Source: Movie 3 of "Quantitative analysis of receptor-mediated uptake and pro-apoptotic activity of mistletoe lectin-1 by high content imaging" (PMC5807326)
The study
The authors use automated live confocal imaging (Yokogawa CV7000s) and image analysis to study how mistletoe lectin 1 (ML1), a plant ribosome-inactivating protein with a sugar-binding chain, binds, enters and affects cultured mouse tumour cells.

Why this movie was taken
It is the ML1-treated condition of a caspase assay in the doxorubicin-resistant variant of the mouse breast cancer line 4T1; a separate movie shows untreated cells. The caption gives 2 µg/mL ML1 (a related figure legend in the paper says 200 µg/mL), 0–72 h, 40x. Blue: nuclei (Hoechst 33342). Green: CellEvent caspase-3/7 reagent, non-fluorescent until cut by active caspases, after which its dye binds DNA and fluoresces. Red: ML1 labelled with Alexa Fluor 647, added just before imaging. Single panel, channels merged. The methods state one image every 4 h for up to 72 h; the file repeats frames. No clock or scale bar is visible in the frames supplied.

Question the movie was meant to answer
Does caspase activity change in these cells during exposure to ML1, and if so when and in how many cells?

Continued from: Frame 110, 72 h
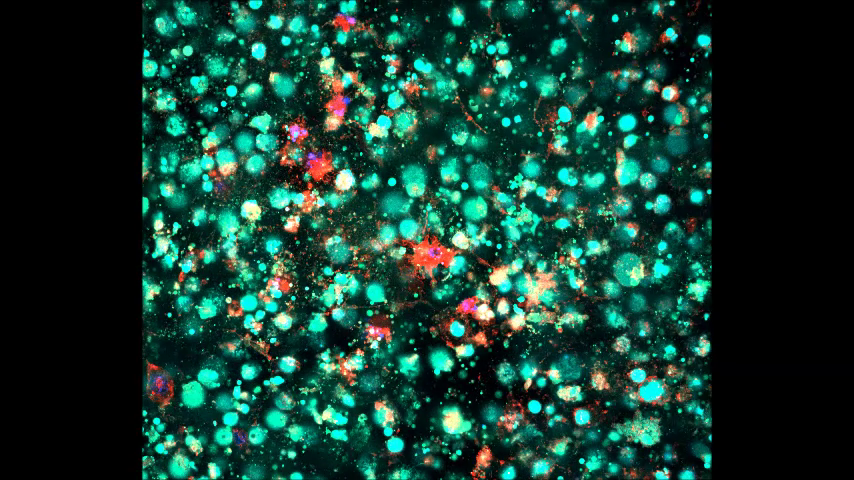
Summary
ML1 binds sugars on the surface of these doxorubicin-resistant 4T1 cells and enters them. From other work, its A chain then depurinates 28S rRNA and stops translation, and the resulting stress can end in apoptosis (PMC11263228); these steps are not visible here. At 0 h the layer is dense, with about 405 detectable nuclei and little caspase-reporter signal. ML1 reaches borders and intracellular puncta by 4 h and accumulates through 20 h. New caspase-positive deaths appear from 8–12 h. By 16 h a giant, probably binucleate cell has died and left a smooth-edged cavity. From 24–28 h neighbourhoods fail and gaps open; by 36 h survivors form tight, ML1-rich islands. By 52–56 h most islands have collapsed, and by 68–72 h almost only debris remains.

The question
Yes: reporter area rises from under 1% of the field at 0–4 h to about 2% at 12 h, 8% at 20 h, 21% at 28 h, 40% at 36 h and just over 50% at 44–60 h. Reporter-negative nuclei fall from about 405 to 375 at 20 h, 240 at 28 h, 150 at 36 h and 45 at 52 h; by 72 h only two doubtful cells at lower left remain. These counts are approximate, because blurred nuclei are missed and some late objects are remnants.

The untreated movie changes the reading. Its reporter area lags slightly until 16 h, matches or exceeds the treated one from 20 to 32 h (peak about 30%), then falls to about 3% by 72 h. Its layer persists, with about 190 reporter-negative nuclei still detectable at 72 h despite fading Hoechst. The early caspase rise is therefore not specific to ML1 and could reflect crowding or imaging stress. What sets the treated cells apart is the continued rise after 32 h and destruction of the layer. This rests on one field per condition, and the dose is inconsistently reported.

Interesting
Cell division may stop before mass death. Untreated cells show several mitotic-looking chromosome plates per image at 8–16 h, whereas I find no clear one in treated cells from 4 to 16 h (moderately sure; four-hour sampling). Translation arrest would explain this. Phospho-histone H3 staining with a translation reporter would test it.

Some cells break down to ML1- and Hoechst-rich remnants with little reporter, notably at upper left at 52 h, though a few gain reporter later. Death may be partly caspase-independent, or dye may reach their DNA late (pattern fairly sure, cause uncertain). A pan-caspase inhibitor, cleaved-caspase-3 staining and a membrane-permeability dye would help separate these.

Visible ML1 load does not predict time of death: heavily loaded cells persist at 36 h while others have died (moderately sure). Toxin delivery to the cytosol or survival-protein levels may matter more.

Many dying cells seem to become large smooth spheres, some in smooth-edged voids. This could be secondary necrosis (speculative; focus may exaggerate size). Caspase-cleaved gasdermin E is a candidate, but with diphtheria toxin, another translation inhibitor, secondary necrosis did not need it (PMC12697764). Z-stacks, propidium iodide, LDH release and gasdermin E knockout would test it.

